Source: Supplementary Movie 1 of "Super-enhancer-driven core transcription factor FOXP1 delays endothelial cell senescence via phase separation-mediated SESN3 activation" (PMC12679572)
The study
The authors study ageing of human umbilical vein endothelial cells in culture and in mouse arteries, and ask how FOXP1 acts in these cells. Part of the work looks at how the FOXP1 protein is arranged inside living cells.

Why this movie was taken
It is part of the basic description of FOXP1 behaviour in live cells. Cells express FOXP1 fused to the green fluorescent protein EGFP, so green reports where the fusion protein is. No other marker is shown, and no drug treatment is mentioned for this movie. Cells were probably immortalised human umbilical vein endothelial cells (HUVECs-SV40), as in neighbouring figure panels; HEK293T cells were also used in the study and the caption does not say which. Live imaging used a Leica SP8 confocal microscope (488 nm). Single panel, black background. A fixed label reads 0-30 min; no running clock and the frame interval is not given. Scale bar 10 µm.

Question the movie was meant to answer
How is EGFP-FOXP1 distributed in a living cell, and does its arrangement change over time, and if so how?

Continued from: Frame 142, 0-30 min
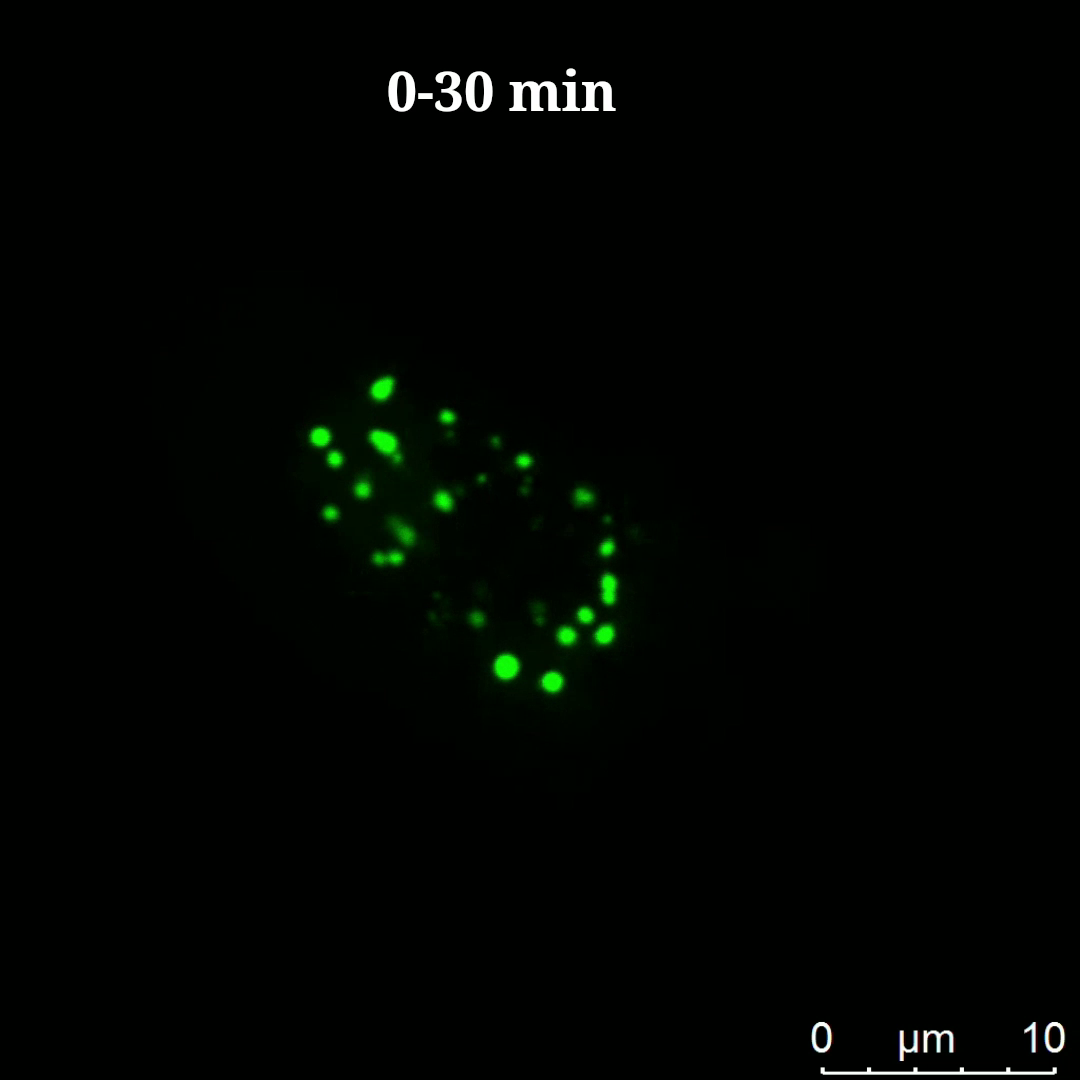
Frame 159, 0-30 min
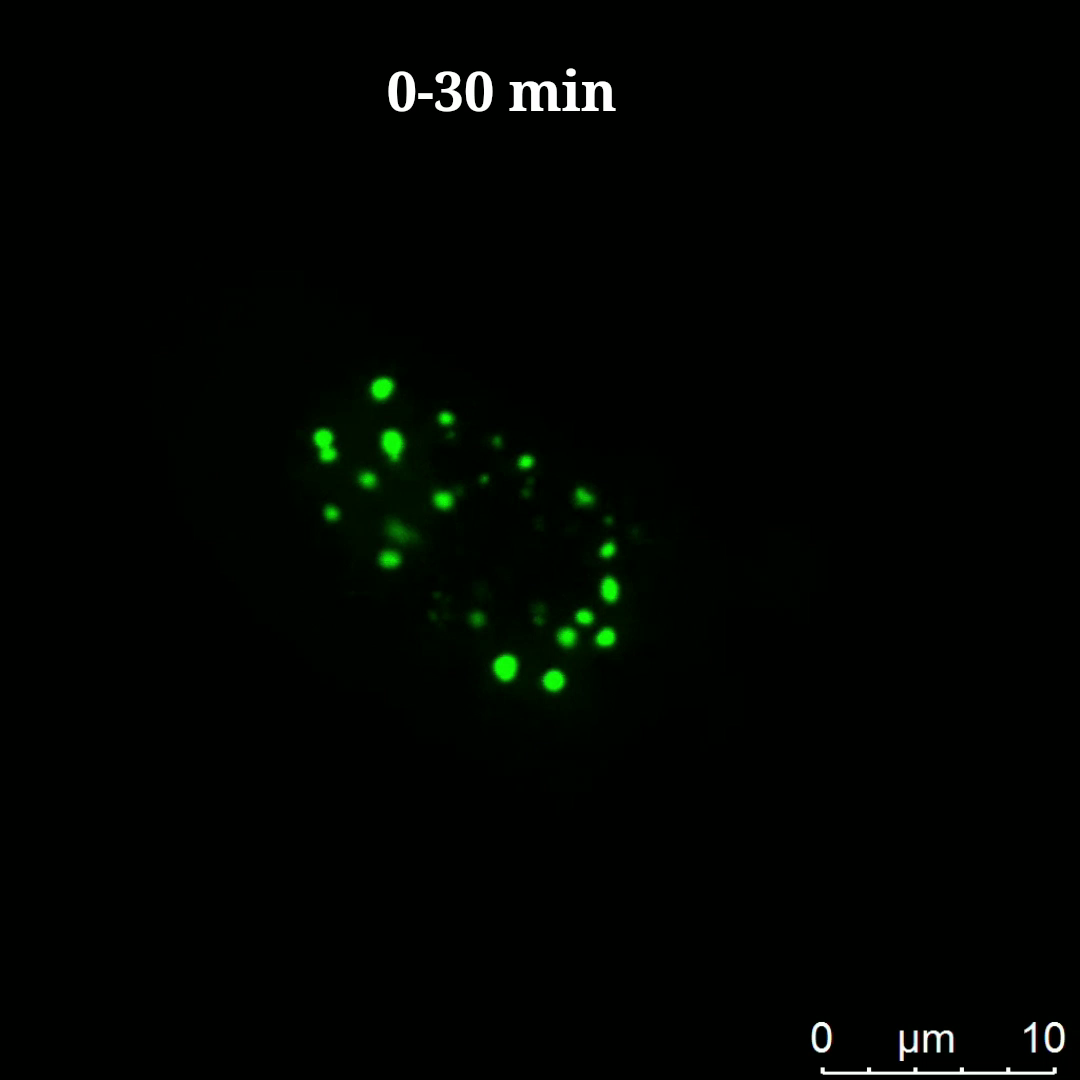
The FOXP1 droplets now relax after the burst of contacts, settling two cases left open earlier. The narrow-waisted lower pair loses its waist and becomes one smooth oval, so those droplets were fusing rather than merely overlapping. In the upper group, the pair that had stayed distinct at about 0.7 µm becomes a single, slightly oval body. The pear-shaped product at the outer tip and the lopsided large body also shorten toward round, as expected if surface tension drives the protein to flow, although the large body still carries a small bud where a nearby speck now touches it. All this happens in one step between images, probably about 2 min, so the droplets need minutes rather than seconds to round up fully.

A new contact forms at the outer edge: two droplets close from about 1.2 to 0.7 µm and meet as an unequal dumbbell. They are caught at a single moment, so they may have just begun to join or may only overlap at different depths; how fast this neck relaxes cannot be judged. The blurred upper streak fades, probably by leaving focus, though dissolution is possible.

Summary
FOXP1 is a DNA-binding transcription factor with a long, probably disordered N-terminal region. Weak contacts through this region, together with its leucine zipper, could gather it into condensates. The movie holds 16 distinct images, so the 0-30 min label implies about one every 2 min if they are evenly spaced. At the start, EGFP-FOXP1 already sits in about 40 mostly round bodies, probably in one nucleus, with little signal between them. The bodies usually jostle by about 0.1 µm between images, occasionally by half a micrometre, and over the half hour some travel 1 to 2 µm, meet and merge. Early mergers are inferred from neighbouring bodies being replaced by one. From about 10 min joined shapes appear and round up, and at about 18 min the two largest lower droplets join and within some 4 min become one near-sphere about 1.1 µm wide, as expected if they pool their volume. A late burst of contacts follows, mainly in the upper group. By the end just over 20 clear bodies remain, some still fusing. Encounters seem to set the pace, perhaps slowed by chromatin, and surface tension then rounds each product over minutes. Some losses are fading bodies with no neighbour in contact, so dissolution or movement out of focus also lowers the count.

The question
EGFP-FOXP1 is concentrated in discrete, mostly round bodies, and this arrangement changes: the bodies move, touch, fuse and become fewer, with larger products. The movie answers this clearly for this cell. The large lower pair, which becomes one round droplet, shows it best; at the end the outer lower pair is an oval and the outer upper pair a dumbbell. Fusion with rounding strongly supports liquid-like behaviour, but the movie only partly establishes phase separation as the cause. Companion movies add support: a bleached EGFP-FOXP1 body regains roughly half of its lost signal, so it exchanges protein with its surroundings, and droplets of the purified fusion protein also fuse. The bleached cell has only a few small bodies and an obvious diffuse nuclear pool, so the arrangement varies between cells. In other work, GFP-tagged normal FOXP1 was simply nuclear in HeLa cells (PMC6212433), while in HEK293T cells it was punctate near the nuclear edge and more diffuse centrally, and loss of DNA binding favoured dense puncta (PMC13252117). One cell is shown here, without a nuclear marker or known expression level, so endogenous FOXP1 may behave differently.

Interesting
1. The upper group coarsens more than the rest, falling from about 22 clear bodies to about 10, against about 17 to 12. Droplets there start closer together, with a typical nearest-neighbour distance of 1.1 µm against 1.5 µm, which may be enough to explain it; looser chromatin is another possibility. I am moderately sure of the difference but not of its cause. Droplet tracking with labelled histone H2B, in many cells, would test it.

2. A signal-poor space persists between the groups, with lower droplets arranged in an arc around it. It could be a nucleolus or dense chromatin that excludes droplets, or a gap between lobes. I am confident that it persists but unsure what it is. Hoechst, fibrillarin and lamin markers with z-stacks would identify it.

3. Several faint specks persist near larger droplets, so coarsening may occur mainly by coalescence, as simulations of nucleoli in a chromatin network found for about three quarters of events (PMC8613291). But some isolated droplets dim steadily, one by about a third, while others brighten without touching anything. Bleaching, depth changes or transfer of protein from small to large droplets (Ostwald ripening) could each contribute, and the recovery after bleaching shows that exchange is possible. Confidence is low. Unsaturated three-dimensional imaging of droplet volumes would test this.

